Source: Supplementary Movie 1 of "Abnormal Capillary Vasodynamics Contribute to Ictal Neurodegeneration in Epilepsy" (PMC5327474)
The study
The authors place a thin (300 µm) bevelled fibre-optic bundle into the hippocampus of living mice and use confocal laser endomicroscopy to film blood flow in single capillaries, in epileptic mice and in non-epileptic controls, while recording EEG.

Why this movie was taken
It is an example of the raw blood flow recordings from which fluorescence over time is measured for each vessel. The animal is an epileptic Kv1.1 (KCNA1) mutant mouse; whether it was awake or anaesthetised is not stated for this movie. Fluorescein-conjugated 2MD dextran, injected into the tail vein, labels the blood serum, so signal shows dye inside vessels; vessel walls and other cells are not labelled. The single channel is shown in false colour (black, red, orange, yellow, apparently from dim to bright). There is one panel; the green outline appears to mark the imaged field. Recorded at 11.7 Hz, with a clock at top left that appears to run from about 1 min 8 s to 1 min 33 s. Scale bar 20 µm.

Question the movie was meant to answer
Does the dye signal in the vessels in view change over time, and if so where, in what way and how fast?

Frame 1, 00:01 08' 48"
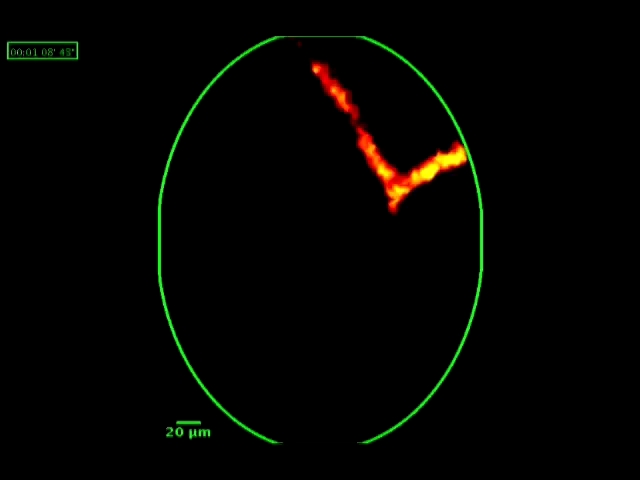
Hippocampal capillaries deliver oxygen and glucose to neurons through tubes barely wider than a red cell. Endothelial cells sealed by tight junctions form the wall, and pericytes sit on it; in other work, pericytes can narrow a capillary, and local neuronal activity normally adjusts its flow. In this Kv1.1 mutant, loss of a potassium channel that restrains axonal firing makes the circuits prone to seizures, so the question is whether capillary flow stays steady or is interrupted. The 2-MD dextran is too large to cross an intact blood-brain barrier and stays in the serum, while red cells exclude it. A lasting fall in signal would therefore suggest less plasma in the lumen, and brief dark gaps would suggest passing blood cells.

At this moment plasma fills two connected limbs, roughly 10 µm across in the dye signal, meeting at a bend with a short stub that is probably a third branch leaving the focal plane. The short limb carries the strongest signal. The long limb is dimmer and patchy, with a thin, faint stretch partway along, which could be a blood cell, a local narrowing or a dip out of focus; one frame cannot separate these. No dye is evident outside the vessels, though the display threshold could hide a faint leak.

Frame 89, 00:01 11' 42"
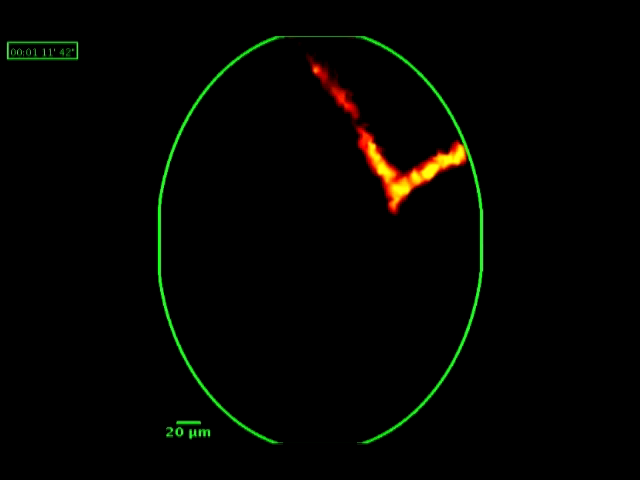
For almost three seconds the plasma filling of both limbs holds nearly steady; then, within about the last tenth of a second, its distribution shifts. Beyond the thin stretch, the far half of the long limb loses about 40% of its signal and its dye column looks thinner. The half nearest the bend, the bend itself and the inner part of the short limb become roughly 15–25% brighter, a gain that begins slightly earlier. The outer short limb stays strongly filled.

The thin stretch keeps its place throughout, so a freely passing blood cell there is now unlikely; a fixed narrowing, a lodged cell or a dip out of focus remain possible. A loss this fast would suit a group of red cells displacing plasma in the far half, and is probably too quick for a pericyte to change the lumen. A slight tilt of the tissue relative to the focal plane could also dim one end and brighten the other. Steady dye alone does not prove flow, since stalled plasma would look similar.

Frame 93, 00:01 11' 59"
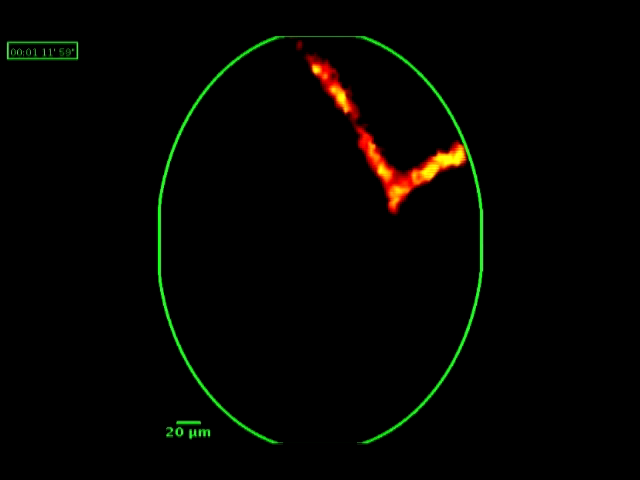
Plasma signal returns to the far half of the long limb within about 0.17 s, so the earlier loss was a brief redistribution rather than a lasting interruption of flow. The dye column beyond the thin stretch brightens and widens, and a faint patch reappears at its far end. Over the same interval the bend and adjoining half of the long limb dim back to their usual level, and the short limb also dips for a frame or two: its outer part by about a tenth, then its inner part.

Red cells at typical capillary speeds could cross much of this roughly 120 µm limb in that time, so a changing mix of cells and plasma is possible, and a dip that shows in the short limb one frame after the long limb fits such a passing disturbance. The opposite changes on either side of the thin stretch also fit a small tilt of the tissue, for example with breathing, although the vessels keep their lateral position. The thin stretch itself persists, so it did not block this recovery.

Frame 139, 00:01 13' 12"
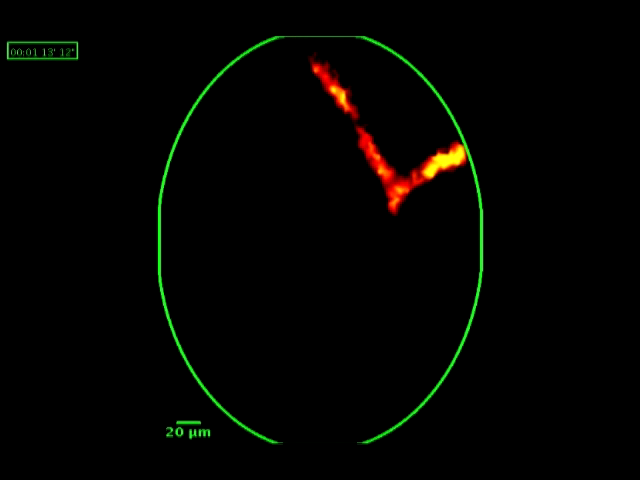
Plasma filling stays broadly steady for about 1.3 s, with only small flickers. Within the last 0.2 s, plasma signal falls around the junction: by about 40% in the inner short limb, 30% at the bend and nearly 20% in the half of the long limb beside it, with a slight fall in the stub. The outer part of the short limb remains strongly filled, leaving a fairly abrupt step in the dye column, and the far half of the long limb hardly changes.

The step could mark red cells, or a larger white cell, displacing plasma at the junction; the single channel cannot show the cells themselves. If blood enters through the short limb, a transient obstruction there could let plasma thin out downstream, but flow direction is unknown. Pericyte constriction would probably be slower than this.

The loss is greatest next to the junction and fades with distance along the long limb, which suits a local event in the blood better than a tilt of the whole field. A local change of depth remains possible, because the vessels keep their lateral position but depth is unmeasured.

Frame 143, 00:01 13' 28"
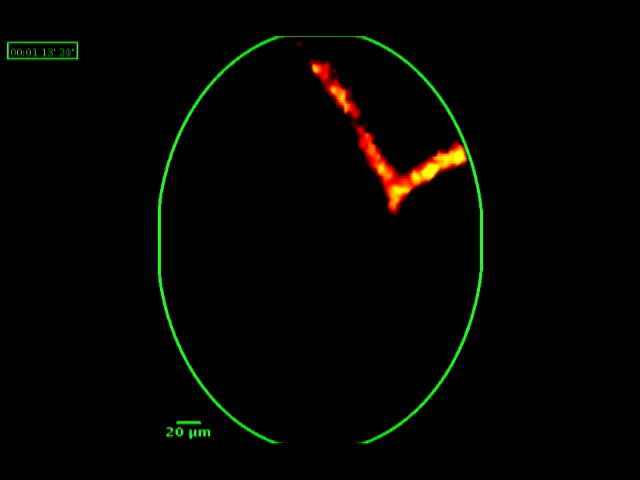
Plasma refills the junction almost at once, so whatever thinned it was a brief event, not a lasting blockage. Within one frame, about 0.09 s, most of the dye signal returns to the bend, the stub and the inner short limb, erasing the step; it then holds, while the near half of the long limb brightens slightly. The low phase lasted only about 0.2 s, consistent with red cells or a white cell crossing the junction and plasma following, and too brief for a pericyte to constrict and relax.

The outer short limb dims slightly as its inner part brightens, so plasma and cells may have redistributed along this limb. The faint patch beyond the long limb's far end reappears at about the same time, but it sits close to the display threshold and comes and goes throughout, so it does not show a filling front reaching that far. A local focal shift remains an alternative. The thin stretch persists through the recovery.

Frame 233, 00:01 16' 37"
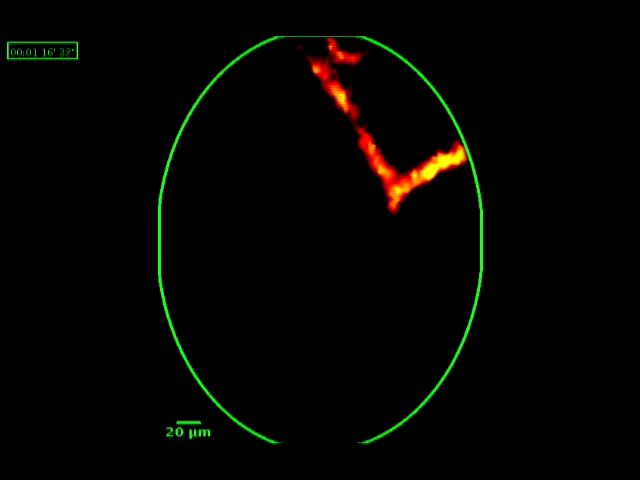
A capillary that carried no detectable plasma dye probably gains plasma here, while signal in its neighbours appears undisturbed. For the first 2.5 s or so, both limbs, the bend and the thin stretch change only by flicker. Then, within about the last third of a second, dye appears in a curved segment just beyond the far end of the long limb. It shows first where this vessel meets the edge of the imaged field, then extends inward to about 35 µm, somewhat narrower than the main limbs. Its supply may therefore lie outside the field; a narrow gap separates it from the long limb, so a connection there is not established.

The sharp, tubular outline fits dye inside a lumen better than leak into tissue. The segment may have been packed with red cells, plugged by a white cell, or cut off by a constricted stretch out of view. A pericyte need not relax suddenly for this: blood pressure could force plasma through once a lumen reopens past a critical width. The steady neighbours weaken a whole-field focal shift, but a local movement could still bring an already filled vessel into focus. Whether it stays filled will help separate these possibilities.

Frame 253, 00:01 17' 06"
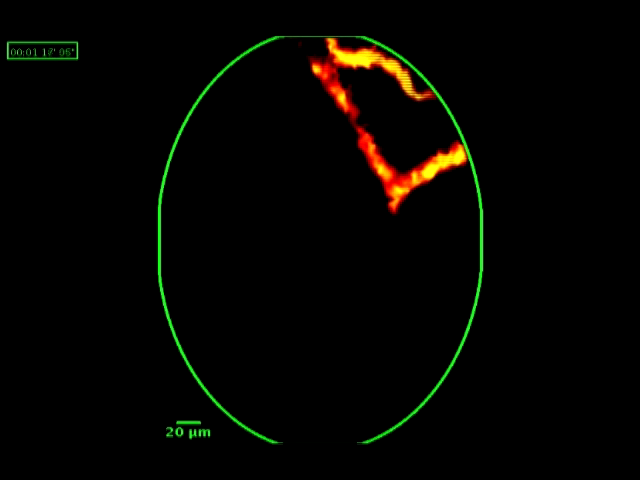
Plasma is probably entering a capillary that held little or no detectable dye, now filling it to the edge of the field. Over the first 0.3 s the curved segment steadily brightens and lengthens a little; then dye appears farther out and covers roughly another 60 µm in under half a second. The inner part of the vessel is now about as wide as the main limbs, so the short, narrow segment I described was only part of its lumen.

That advance implies about 0.1–0.2 mm/s, slow but plausible for a capillary that has just been reopened. It suggests flow from the inner end outward, though the moving edge need not be a true plasma front: a faint patch appears ahead of it, beyond a join of about 14 µm that stays dark for another tenth of a second or so. The inner part also shows a small dim-centred spot near its outer end. Such spots and joins may be places where the lumen is deeper, narrower or less well sampled by the fibres, and so cross the display threshold late.

Both main limbs and the thin stretch stay nearly steady, which argues against a whole-field focal shift or widespread change in perfusion; local tissue movement remains possible.

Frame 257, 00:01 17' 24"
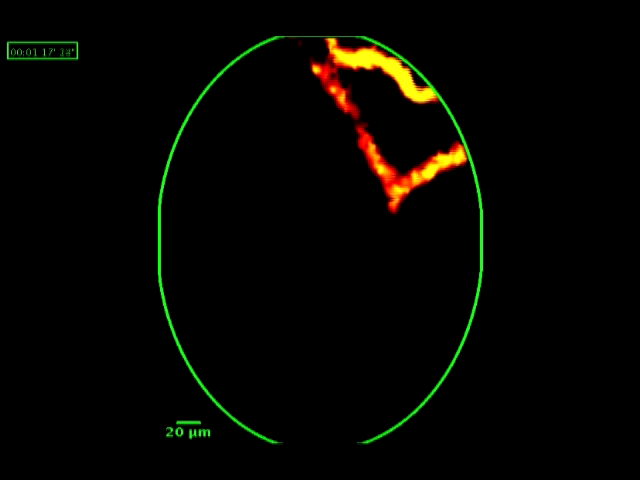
The newly visible capillary now shows strong dye signal along its whole visible length, consistent with plasma largely replacing whatever kept it dark. Within about 0.17 s, its thin, dim outer part roughly doubles in apparent width and matches the inner part in brightness. The vessel thickens in place rather than behind an advancing edge, so the speed I inferred earlier may not be a flow velocity.

The widening need not be dilation: as signal rises, the dimmer edges of the lumen cross the display threshold. A pericyte relaxing along the whole segment would probably be slower, but release of a single constricted point, in or out of view, could let blood pressure refill the rest this quickly. Clearance of packed red cells or a white cell would fit as well, and so would the vessel continuing to rise into focus. The display is near its maximum, so individual red cells could pass unseen.

Both main limbs change only by flicker, so no matching loss of plasma is evident in the neighbours yet.

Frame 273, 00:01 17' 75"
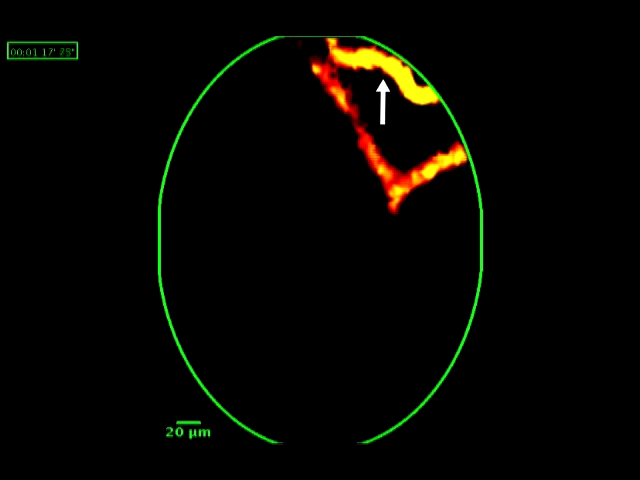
The newly visible capillary has reached a plateau: its lumen stays filled with plasma dye along its whole visible length for about half a second, with only a slight smoothing and widening of its outer bend. At typical capillary speeds, a short cell-free pocket of plasma would probably have passed through by now, so sustained plasma filling fits better, as does a vessel that has come to rest in focus. The authors' arrow now marks this vessel, but does not say which explanation they favour.

The capillary stays brighter than both main limbs. It may hold plasma with few red cells, as happens in other work when branches divide cells and plasma unequally. Bright plasma would then not guarantee good oxygen delivery, or even flow. Better focus could also explain the difference, and the saturated display hides any red-cell gaps.

The far half of the neighbouring long limb loses about a quarter of its signal for roughly a tenth of a second, then recovers. So brief a dip suits passing cells or a small local movement, and is too short to be a lasting diversion of plasma into the new vessel. The thin stretch persists.

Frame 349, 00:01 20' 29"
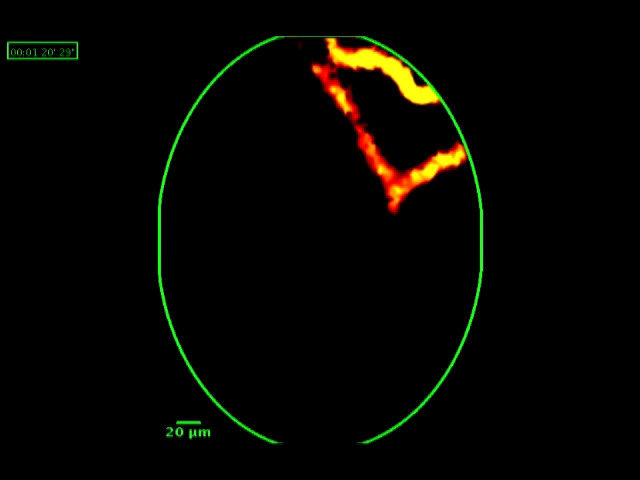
The newly visible capillary stays filled with plasma dye for another 2.5 s, about 3 s in all since it reached its plateau, with no dark gap and no change in outline. Whatever changed has outlasted the earlier dips at the junction, which reversed within a few tenths of a second. A brief plasma pocket in moving blood is now unlikely. Mice usually breathe at least once a second, so a to-and-fro breathing movement should have dimmed this vessel again by now; a one-off tissue shift that brought it into focus would still fit.

While this capillary is full, the long limb carries about 7–9% less signal than before it filled, and its thin stretch about 15% less; the short limb changes less. The long limb then returns to its former level within about 0.2 s, shortly before the end of this interval, while the new capillary is still full. The dip could mean that the branches share plasma, but a recovery without any loss from the new capillary argues against a simple steal and leaves a slight local focal shift possible. Steady dye still cannot tell flowing plasma from stalled plasma, particularly where the display is saturated.

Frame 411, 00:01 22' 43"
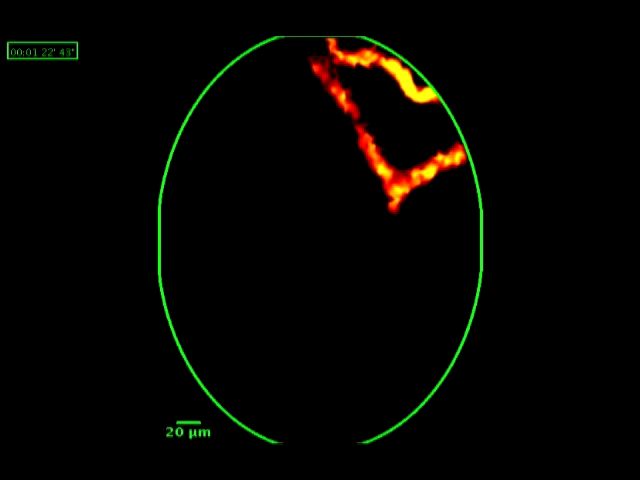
The newly visible capillary is losing plasma signal, most clearly in its inner half, so its plateau lasted only about 3 s. The loss begins within the first few tenths of a second of this interval, and by its end the inner half has lost about a quarter to a third of its displayed signal, become mottled and thinned. The outer half stays near saturation and narrows only slightly.

The inner half also filled first, so red cells entering from that end could now be gradually replacing plasma. The loss is slower than a single cell's passage, and no separate dark gap travels along the vessel. Pericyte narrowing suits this pace: in mouse cortex, light-activated pericytes constrict capillaries quickly over the first few seconds and then more slowly over tens of seconds (PMC7201096). The thinner outline may nonetheless be signal falling below the display threshold. Continued drift through focus could also dim the inner half first.

In the last frame only, plasma signal drops by about a sixth in the outer short limb and a fifth in the far half of the long limb. That is another event in the main limbs on the scale of passing cells or a small movement, separate from the slow loss. The bend stays filled.

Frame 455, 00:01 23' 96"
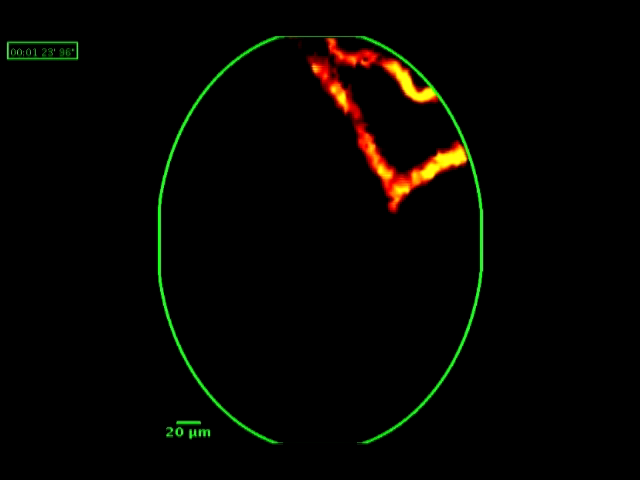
The curved capillary keeps losing plasma signal for another 1.5 s, so its decline is gradual rather than the passage of one cell. The inner half dims further and, late in the interval, holds a dark spot a few micrometres across with dye around it. A red cell excluding dye could look like this, but a dim-centred spot stood in the same place while this vessel was filling. It is therefore probably a fixed feature of the lumen or of the fibre sampling that shows whenever signal is low, rather than a stalled cell. The outer half remains saturated along its core but narrows, so the loss now reaches the whole visible vessel.

The outer short limb and the far half of the long limb regain their plasma signal within about 0.1 s at the start of the interval, so their fall was a single brief dip. Both then only flicker. Their recovery has no counterpart in the curved capillary, whose slow loss proceeds independently.

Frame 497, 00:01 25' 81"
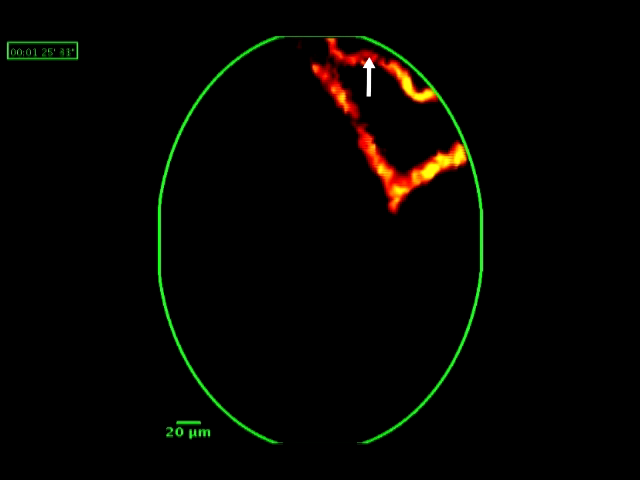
The curved capillary is still losing plasma signal, and the loss now clearly involves its outer half. The inner half fades further, the join between the halves thins, and the outer half narrows steadily as its saturated core shrinks to about half its earlier extent. The authors' arrow marks the faded inner part.

This vessel filled in about a second but has been emptying for nearly five. Spreading outward over several seconds, the loss is far slower than typical capillary flow, so a simple front of red cells washing through is unlikely. A gradual rise in red-cell content, slowing flow or pericyte constriction would suit this pace, as would drift out of focus. The join fades early, having also been among the last parts to gain dye, so it is probably a stretch that is narrower or deeper than its neighbours rather than the site of a newly arrived cell.

Both main limbs remain filled and only flicker, so the loss is mainly local.

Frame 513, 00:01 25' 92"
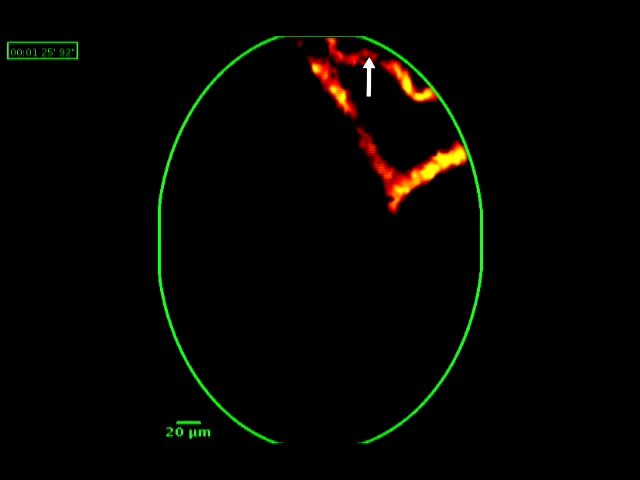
Plasma signal now falls abruptly in the half of the long limb between the bend and the thin stretch. For most of this roughly half-second interval that half stays filled; then, within about 0.1–0.2 s, some 45 µm of it dims by almost half and thins almost together. The thin stretch loses a similar share and the bend about a quarter, while the short limb stays well filled and the far half brightens slightly.

A train of red cells entering from the junction could displace plasma this quickly, whereas pericyte narrowing probably could not. Yet opposite changes across the thin stretch resemble the first redistribution in reverse, so slight tissue tilt remains a strong alternative. Whether the signal recovers will show if this is another brief dip.

The curved capillary continues its slower decline, and the join between its halves now lacks detectable dye over a few micrometres. This could be a narrowing, a lumen locally occupied by cells, or signal below threshold at a place that was also late to fill, and does not prove stopped flow. My conclusion that the loss was mainly local to this vessel no longer covers everything changing here.

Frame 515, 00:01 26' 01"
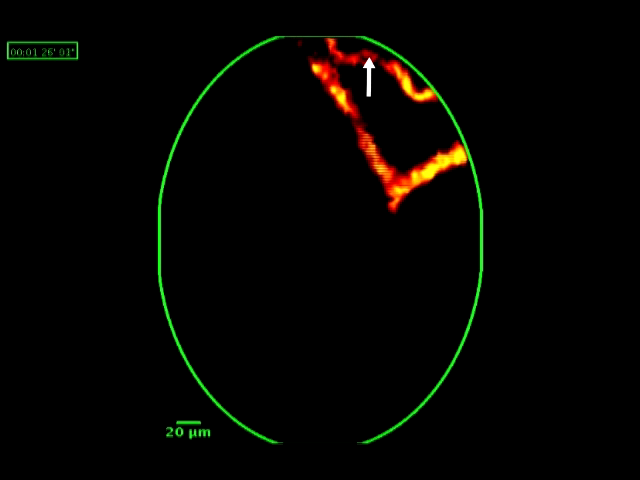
Plasma signal returns to the half of the long limb between the bend and the thin stretch, so its loss was another brief dip, not a lasting block. Within one frame, about 0.09 s, the roughly 45 µm segment brightens and widens along its whole length, and a little dye reappears at the edge of the thin stretch. Alternating bright and dim scan lines suggest the frame blends two moments, so no filling front can be traced.

A short train of red cells passing, with plasma behind it, would fit: crossing this segment in one frame needs about 0.5 mm/s, plausible for a capillary. Pericyte narrowing and relaxation would be far too slow. The far half and short limb hardly change, with no matching dimming across the thin stretch, which weakens the tilt I favoured; a very local focal shift remains possible.

The curved capillary stays depleted, its join still without detectable dye, so its slower loss did not reverse along with this dip.

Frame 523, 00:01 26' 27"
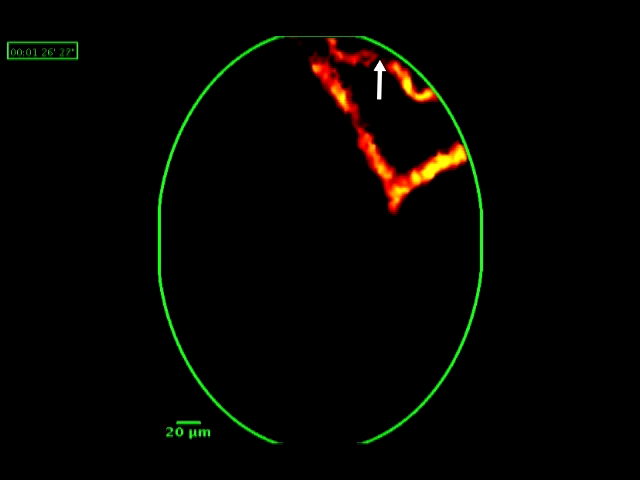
The curved capillary keeps losing plasma signal, and the depleted stretch at the join between its halves becomes more obvious. Over about a quarter of a second the faint dye on either side of it recedes, mainly at the outer half's inner end, so the dim stretch lengthens from about 6 to 9 µm, although its fully dark part is still only a few micrometres. The authors' arrow has moved onto this gap. A red or white cell lodged there, or a narrowing, could exclude plasma over that length. A lumen sinking out of focus or fading below the display threshold would look the same, so the gap does not prove blocked flow. The join was also dark while the vessel was filling, which favours a lasting property of this place over a cell that has just arrived.

The inner half again shows the dark spot ringed by faint dye, in the place where it appeared both during filling and as the signal fell. This fits a fixed feature better than a stalled cell.

The near half of the long limb stays refilled, confirming that its loss was a passing dip. The main limbs otherwise only flicker, so the curved capillary's slower loss proceeds independently of theirs.

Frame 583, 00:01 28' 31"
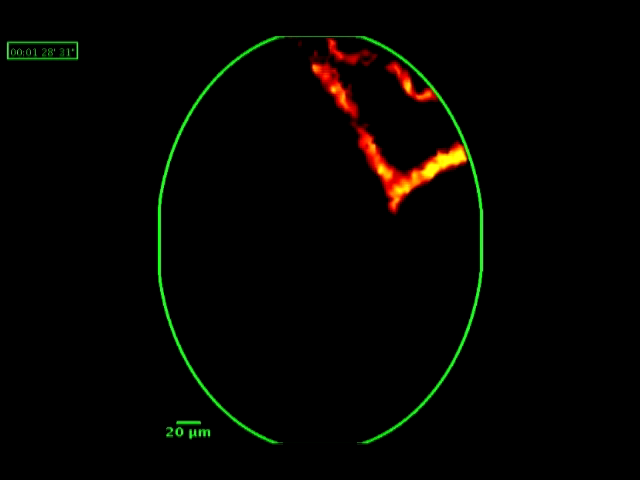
The curved capillary keeps losing plasma signal, now along the whole outer half at once. Over about 2 s its brightest core shrinks to one small patch near the middle, and the inner half fades further. The visible outline of the outer half also narrows, by roughly 15%. That is about what a lumen of unchanged width would show as its edges sink below the display threshold, so the outline neither supports nor excludes pericyte constriction. A rising share of red cells in the lumen or a vessel slipping out of focus would look much the same.

The gap between the halves loses its last faint dye in the first second or so, becoming about 10 µm long, and then holds its place. A fixed narrowing would do this, but so would a short dip below the focal plane. The dark spot with its thinning ring of dye remains where it was, again as a fixed feature would.

Both main limbs only flicker and the short limb stays near saturation, so the loss remains local, and any focal drift must be local too.

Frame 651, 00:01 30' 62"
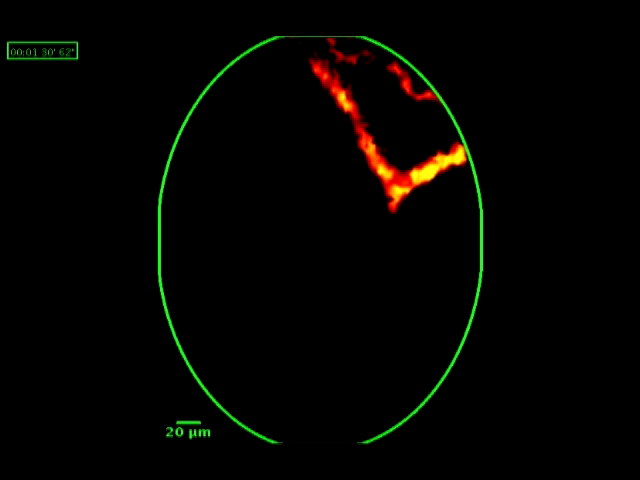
The curved capillary has lost the bright core of its plasma signal, and its outer half thins as well as dims, most clearly at its outer bend. The decline runs on at much the same pace throughout these two seconds, with no sudden step. Thinning could mean pericyte constriction, but signal this close to the display threshold narrows any lumen's outline. The gap lengthens to about 14 µm as its edges recede, and the dye ring around the dark spot breaks up.

In the last frame, dye bridges the long limb's thin stretch, making this limb nearly continuous, while its far tip is dim. Such momentary bridging has happened several times before, so it is part of this stretch's flicker. It does weaken the idea of a complete, permanent block there, and it would fit plasma passing between red cells or a small change of focus. Both main limbs stay filled, so perfusion has not visibly failed there.

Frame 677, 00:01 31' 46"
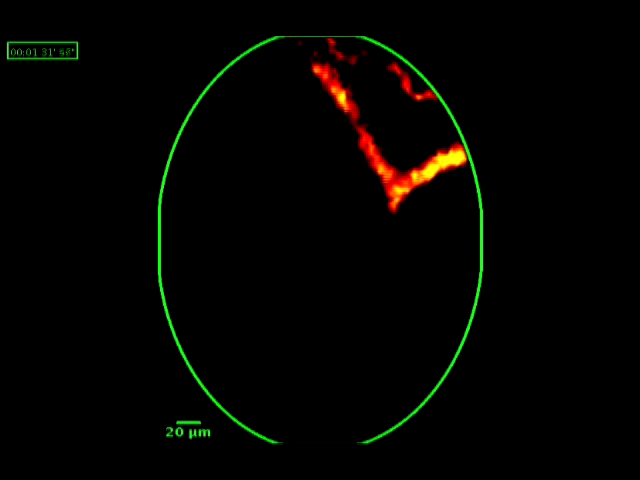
The thin stretch of the long limb loses its bridging plasma signal again at once, in about 0.07 s, and then flickers around its usual low level, so the near-continuous filling I described was momentary and does little to rule out a lasting narrowing. The limb's far tip brightens again within the next 0.2 s. Passing red cells or a small tissue movement could do either. In the last 0.1 s, the half nearest the bend dims by about a fifth and the far tip dims too, while the short limb stays strongly filled; this could be another brief dip, or flicker.

The curved capillary continues its slow loss. Its outer half dims by roughly another tenth, leaving a slightly brighter spot at its outer bend. Its inner half keeps fading, widening the gap to well over 15 µm as its ringed end drops out. Such gradual retreat could mean more red cells in the lumen, a narrowing vessel or slow drift out of focus; a single lodged cell would not explain the spreading loss.

